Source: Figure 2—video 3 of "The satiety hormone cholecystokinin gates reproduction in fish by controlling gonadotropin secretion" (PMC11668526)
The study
In fish, the gonadotropins LH and FSH are made by separate pituitary cell types. The authors use receptor mutants, calcium imaging and hormone assays in zebrafish to ask which brain signals control each type.

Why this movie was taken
It belongs to the description of spontaneous activity in vivo, with no stimulus applied. An adult transgenic zebrafish (FSH:RCaMP2, LH:RCaMP2, FSH:GFP) is anaesthetised and immobilised, its pituitary exposed from the ventral side, water flowing over the gills, and imaged by two-photon microscopy. Both cell types express the red calcium sensor RCaMP2 (brighter when calcium rises); only FSH cells also express GFP. Left panel: reference overlay, FSH cells green, LH cells magenta. Right panel: the same field over time in a heat colour scale, apparently RCaMP2 intensity (dark blue low, yellow-white high). Scale bar 20 µm. The printed clock runs 00:02 to 08:19 min:sec, about 2 s per movie frame; the caption's 2000 frames at 10 Hz does not match this clock.

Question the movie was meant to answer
Without stimulation, does calcium change in LH and FSH cells in the living fish, and with what timing, duration and coordination within and between the two types?

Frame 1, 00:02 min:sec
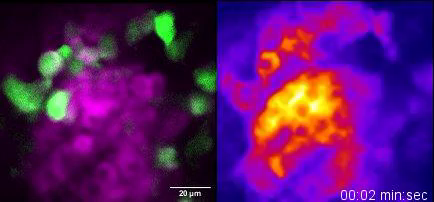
The pituitary of this living fish holds two gonadotropin-secreting cell types: LH cells packed into a compact central mass, and GFP-positive FSH cells lying around its edge singly or in small groups. In both, a rise in cytosolic calcium, through membrane channels or release from internal stores, drives hormone granules to fuse and empty into the blood. Brain peptides delivered by nerve endings in the gland normally set that calcium; in fish, unlike mammals, hypothalamic axons enter the pituitary directly. LH cells in other fish work are known to be coupled by gap junctions, so they could fire together, whereas scattered FSH cells might act more independently. With nothing applied, the recording asks whether either type is active by itself, and how synchronously.

At the start, RCaMP2 signal is strongest in the upper part of the LH mass, where dark centres are probably nuclei excluding the sensor. One FSH cell beside the mass shows a similar bright rim, while FSH cells on the opposite flank are barely above background. This is not yet a ranking of activity, because raw intensity also depends on sensor expression and depth. Only changes within each cell over time will reveal calcium events.

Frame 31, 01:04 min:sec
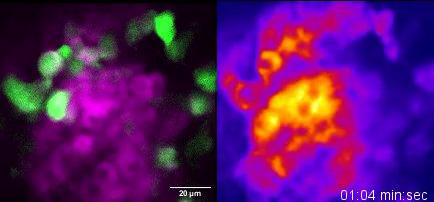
Neither gonadotroph type shows a convincing calcium event in this first minute. The clearest change comes at 00:54. Within one two-second frame the elongated FSH cell at the outer flank, the tail beside the strongly GFP-positive FSH cell and the FSH cell at the field edge all brighten, while the LH core loses about a tenth of its signal. Dim tissue outside the labelled cells brightens in the same frame, and most of the change has reversed about ten seconds later.

Calcium entry or store release would not be expected to alter tissue with little or no sensor, or to move two cell types in opposite directions at the same instant. A brief jolt through the focal plane explains all of it better than a shared input to FSH cells.

The slower trend before the jolt has the same pairing: the elongated FSH cell gains a little while the LH core dims slightly, which probably reflects slow drift in depth. The bright-rimmed FSH cell is steady through the jolt. With nothing applied, both types seem to be resting so far.

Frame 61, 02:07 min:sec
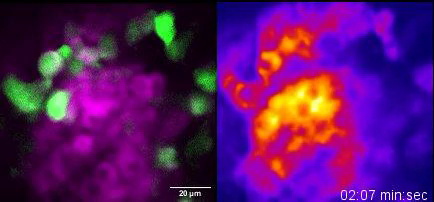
Both gonadotroph populations are quiet over this minute. The elongated FSH cell settles after the jolt and then creeps up slightly. The FSH cells on the far flank show no shared rise, and the bright-rimmed FSH cell stays level, so nothing yet suggests that these cells share an input.

The LH mass keeps its pattern of bright cytoplasm around dark nuclei. A small patch near its flank looks slightly brighter by 01:56 to 02:07, but this is close to the flicker level and does not spread to neighbouring cells. If these cells are coupled, as dye transfer and gap-junction blockers indicate for tilapia LH cells (PMC4815020), nothing is starting a shared event here.

Calcium entry and clearance are probably near balance, with little stimulatory input arriving. Anaesthesia may contribute by dampening hypothalamic drive.

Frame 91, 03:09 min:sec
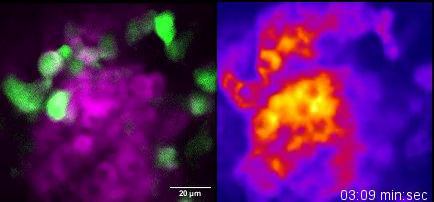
The LH cells remain at rest: bright cytoplasm around dark nuclei persists across the mass, with no joint rise or spreading signal. If gap junctions link these cells, nothing is triggering a shared event.

The FSH cells change only faintly and in step. The tail beside the strongly GFP-positive one, possibly a separate, dimmer FSH cell beneath it, brightens from about 02:27, stays raised until 02:59 and has partly faded by 03:09. The elongated FSH cell on the opposite flank follows the same course, and so does dim tissue outside the cells. The small round FSH cell on the far flank and the LH core dip slightly and begin to recover over the same period.

Cells on opposite sides of the gland rising together, with tissue outside them, while the LH core falls in mirror image, fit a slow movement through the focal plane better than a calcium rise from shared input. Both types therefore still appear to rest, with clearance matching whatever weak entry there is.

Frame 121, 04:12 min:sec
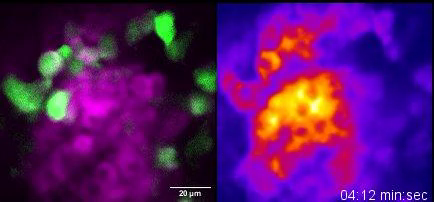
Neither gonadotroph type shows a calcium event this minute, although the elongated FSH cell at the outer flank slowly loses RCaMP2 signal. Its bright rim holds until about 03:30, then fades stepwise through 03:51 to 04:12, while the dark nucleus remains visible. A falling resting calcium would look like this, but the same decline runs through the tail by the strongly GFP-positive FSH cell, the FSH cell at the field edge and dim tissue outside the cells; the bright-rimmed FSH cell also loses a few percent.

The LH core moves the other way, brightening slightly from about 03:40 with no spread from cell to cell. This is the earlier pairing in reverse, so the focal plane is probably drifting slowly back rather than the two populations exchanging activity. The small round FSH cell on the far flank, which varies with the LH core, holds its level.

So far neither type shows a clear, sharp transient, and basal drive to both appears weak.

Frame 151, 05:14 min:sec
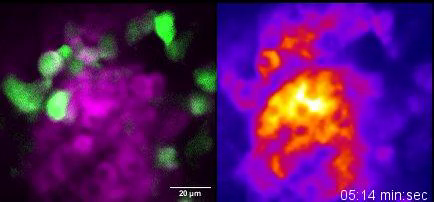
The LH cells now show their broadest change so far, a slow rise in RCaMP2 signal across much of the mass. It begins around 04:43 in cells at the flank facing the far FSH cells. By 05:04 to 05:14 it is clear in a cluster low on that flank and in the already bright core. Neighbouring LH cells climb over some thirty seconds, without an abrupt onset or a travelling front. If this is calcium, it suggests weak, sustained entry or store release shared by many cells; gap junctions or common input could spread it, but neither is tested here.

FSH cells do not follow as one population. The elongated cell keeps fading and the bright-rimmed one dims slightly, while the round cell beside the brightening LH flank rises modestly. Different activity in the two types is possible, but one side of the gland gaining as the other loses also fits a slight tilt or depth drift. The signal has not yet fallen back, so this is not a completed transient.

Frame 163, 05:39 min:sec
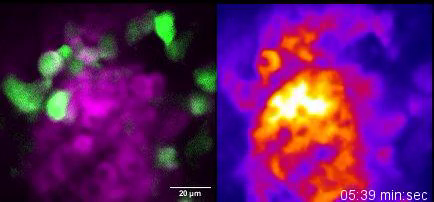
The LH cells now begin a shared, fast calcium rise, the first convincing one in this recording. The LH mass holds its level until about 05:29. LH cells at the end of the mass farthest from the bright-rimmed FSH cell then start to brighten, and within two to four seconds, by 05:33 to 05:35, the core and a GFP-negative, probably LH, cell outside the flank follow. Such a short lead could mean spread through gap junctions or a common input with unequal delays. The speed suggests channels opening or stores releasing in many cells together, and cell outlines stay in place, so drift is a poor explanation.

FSH cells are not simply silent. A weakly GFP-positive cell next to the bright-rimmed one brightens from about 05:18 to 05:29, before any LH cell surges. One of the earliest bright spots of the surge lies under a strongly GFP-positive cell abutting the core, so an FSH cell may be among the first, although an overlapping LH cell could give the same signal. The round FSH cells on the far flank rise slightly from about 05:35. The bright-rimmed FSH cell gains a little, part of which may be stray light, while the elongated one barely changes.

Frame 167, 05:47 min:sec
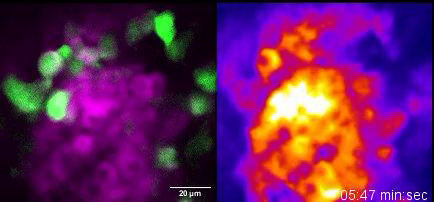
The LH cells are still loading with calcium, and the rise now involves most of the mass rather than the core alone. RCaMP2 climbs steadily from 05:39 to 05:47 in the cells at the far end and in a mid-mass group, while part of the core sits at the top of the colour scale, so its peak cannot be judged. Entry or store release is still outpacing clearance some twelve seconds after onset.

Cells beyond the flank are part of the same episode. GFP-negative, probably LH, cells there brighten strongly, including a small one that was barely visible at 05:39. The round GFP-positive FSH cell beside them climbs clearly by 05:47, and the smaller round FSH cell on the far flank rises too. All of them had begun to rise within a few seconds of the core, so they differ more in the steepness of the climb than in its start. Their discrete outlines, with dimmer tissue between them and the mass, make stray light unlikely.

The bright-rimmed FSH cell gains only slightly and the elongated one does not respond, so FSH recruitment is partial. Common brain input or a fast signal from LH cells could explain this; a lag of seconds cannot separate them.

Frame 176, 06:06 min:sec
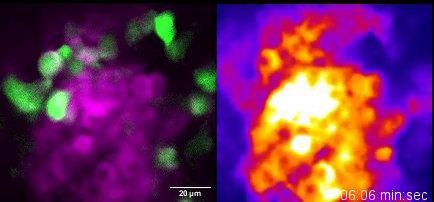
The LH cells keep accumulating calcium as a group some thirty seconds after onset, so this is a sustained response rather than a brief spike. Individual cells climb on their own schedules. The far-end cells that rose first level off by about 05:58, suggesting that their entry and removal have come into balance. One mid-mass cell jumps to the top of the scale by about 05:54 to 05:56. The corner cell and the cells along the flank are still climbing at 06:06. Gap-junction coupling or shared brain input could recruit them together, with staggered timing reflecting each cell's excitability or sensor level.

The round FSH cell beyond the flank brightens until about 05:58, then nearly levels off, as does the elongated GFP-negative cell near it. The smaller far-flank FSH cell and the weakly GFP-positive neighbour of the bright-rimmed cell continue to rise slowly; for the neighbour, next to the bright core, some of this could be out-of-focus LH light. The bright-rimmed FSH cell holds a small gain, and the elongated and most strongly GFP-positive FSH cells stay near baseline, so FSH participation remains uneven. The GFP-positive cell abutting the core is now lost in the saturated area.

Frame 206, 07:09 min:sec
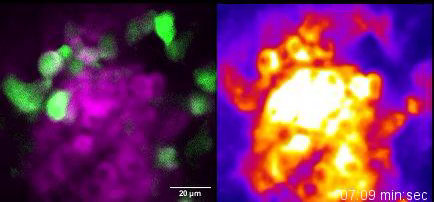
The FSH cells now fire sharp transients one after another, starting about a minute after LH onset. The bright-rimmed FSH cell jumps at 06:35, peaks at 06:37 and falls by nearly half of its jump within ten seconds. Its weakly GFP-positive neighbours follow by about 06:50, and the most strongly GFP-positive FSH cell and the FSH cell at the field edge rise between 06:50 and 06:54. At about 07:00 the elongated FSH cell, the thin GFP-positive bridge beside it and the bright-rimmed cell flare together within two frames; for the bright-rimmed cell this is a second transient some 25 seconds after its first. The small far-flank FSH cell, already raised with the LH surge, steps up again from about 07:02. The round FSH cell fades from about 06:19.

The LH cells reach their fullest recruitment by about 06:27, but they do not share one plateau. The far-end cells that rose first decline from about 06:17 while the corner and flank cells are still filling, so the first to load are the first to clear.

The bridge suggests local coupling between two FSH cells, and zebrafish FSH cells do contact neighbours (PMC4815020). A factor from LH cells or separate brain peptides could start the sequence. GnRH alone is a less likely shared signal, because adult female zebrafish FSH cells lacked detectable GnRH receptor transcripts (PMC11565244).

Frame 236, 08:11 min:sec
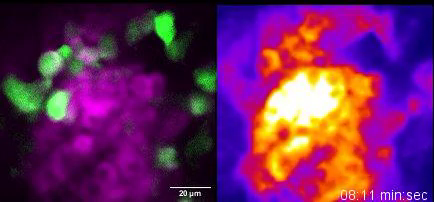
The LH cells are now leaving their raised state across the mass: removal by pumps and exchangers exceeds entry or store release. The corner, flank and GFP-negative, probably LH, cells fall gradually, following the far-end cells that began earlier. By 08:11 most unsaturated LH cells have lost roughly half to two thirds of their rise, and the saturated core has shrunk by about a third. This minute-long decline is much slower than pumps or the sensor usually need, so the drive is probably waning rather than stopping abruptly.

The FSH cells keep firing as LH calcium falls. The far-flank FSH cell peaks near 07:15. The elongated cell has lost most of its signal by 07:19, less than twenty seconds after its peak. Then, between about 07:28 and 07:34, the bright-rimmed cell fires a third transient, and its weakly GFP-positive neighbours, the strongest GFP cell and one end of the elongated cell rise again. Transients some 25 to 30 seconds apart suggest cycles of entry or store release, and their near coincidence suggests shared input or contact between FSH cells.

Afterwards they part company. The bright-rimmed and elongated cells are almost back to baseline by 07:55, whereas the round, far-flank, field-edge and strongest GFP cells remain clearly raised, much like the LH cells. Unequal timing argues against bleaching or drift alone.

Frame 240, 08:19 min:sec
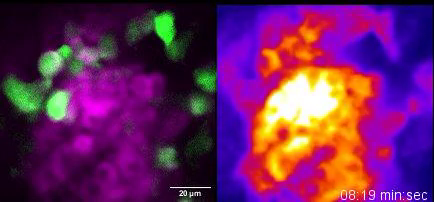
The LH cells continue their slow decline over these last eight seconds. RCaMP2 in the saturated core hardly changes, but the corner cell loses about a tenth of its remaining rise and the GFP-negative cells beyond the flank also slip, so calcium removal still slightly exceeds any remaining entry or store release. Because the recording stops before the LH mass returns to its starting level, the episode lasts more than two and a half minutes, and its full length is unknown. No FSH cell starts a new transient; the round one beyond the flank remains raised.

Without stimulation, then, this fish showed one clear episode in over eight minutes: a prolonged rise shared across LH cells and some FSH cells, followed a minute later by short, repeated transients in other FSH cells. That order suggests LH activity or related brain signals may recruit FSH cells, but a single event cannot establish a rule. Hormone release was not measured here, so secretion during the episode is only probable. In mammalian gonadotrophs spontaneous calcium rises are usually too small to drive it (PMC3786263), although this episode is far longer than such brief activity.

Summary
LH and FSH cells secrete their hormones when cytosolic calcium rises, and RCaMP2 reports that calcium here without any applied stimulus. For over four minutes both types were quiet: the faint changes, including a sudden one at 00:54, involved tissue outside the cells and opposite shifts in the LH core, so they were probably movement in depth. LH cells climbed slowly from about 04:43. A fast surge began at 05:29–05:31 in LH cells at one end of the mass and reached the core by 05:33–05:35. Recruitment was fullest by about 06:27. The first cells to rise began to fall from about 06:17, while others were still filling; by 08:19 the LH cells had recovered only partly.

FSH cells behaved in two ways. The round and far-flank cells rose with the LH surge and stayed raised for minutes. Others fired short transients about a minute later: the bright-rimmed cell at 06:35, its neighbours by 06:50, the most strongly GFP-positive cell by 06:54 and the elongated cell at 07:00. Several fired again, at about 07:00 or 07:28–07:34. Gap junctions, brain input or signals from LH cells could recruit these populations; none was tested here.

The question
Partly answered. Calcium does change spontaneously in both types. LH cells rise together, with onsets seconds apart but peaks spread over more than thirty seconds, and stay raised for over two and a half minutes. Some FSH cells follow the LH time course; others fire transients of roughly ten to twenty seconds, repeated every 25–30 seconds and partly synchronous between neighbours. The whole LH mass is therefore recruited as one, whereas FSH coordination is looser and local, and the two types are linked in time in this episode.

The frames at 03:09, 05:39, 06:06, 07:09 and 08:19 show the quiet state, onset, spread, FSH firing and incomplete recovery. One episode in one fish gives no frequency or fixed order; in a companion recording from the same study, described as one in which only FSH cells were active, cells also show short, repeated transients. Core saturation hides peaks, out-of-focus LH light may add to FSH cells beside the mass, and anaesthesia may alter activity. The printed clock fits 2000 frames at 4 Hz, the rate given for most companion movies, rather than the caption's 10 Hz.

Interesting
1. LH cells at one end of the mass rose first, by two to four seconds, and were the first to decline. They could be more excitable starter cells, or simply receive and lose input first. Confidence is moderate for the order, low for the cause. Faster imaging of repeated episodes, then ablation of the leading cells or gap-junction block, would test this; such blockers abolish the LH but not the FSH secretory response to GnRH in tilapia (PMC4815020).

2. The bright-rimmed and elongated FSH cells flared together at 07:00, along with the thin GFP-positive bridge between them. They could be coupled through this contact, or share an input. Confidence is high for the coincidence, low for the cause. Dye transfer, or stimulating one cell while watching the other, would distinguish these.

3. The round FSH cell rose with the LH surge and decayed as slowly as LH cells. It could be coupled to LH cells, share their input, or make both hormones; single-cell sequencing finds some LH-subunit transcript in zebrafish FSH cells (PMC11565244). Confidence is high for the timing, low for the explanation. Labelling both hormones, dye transfer and stimulation of single LH cells would separate these.

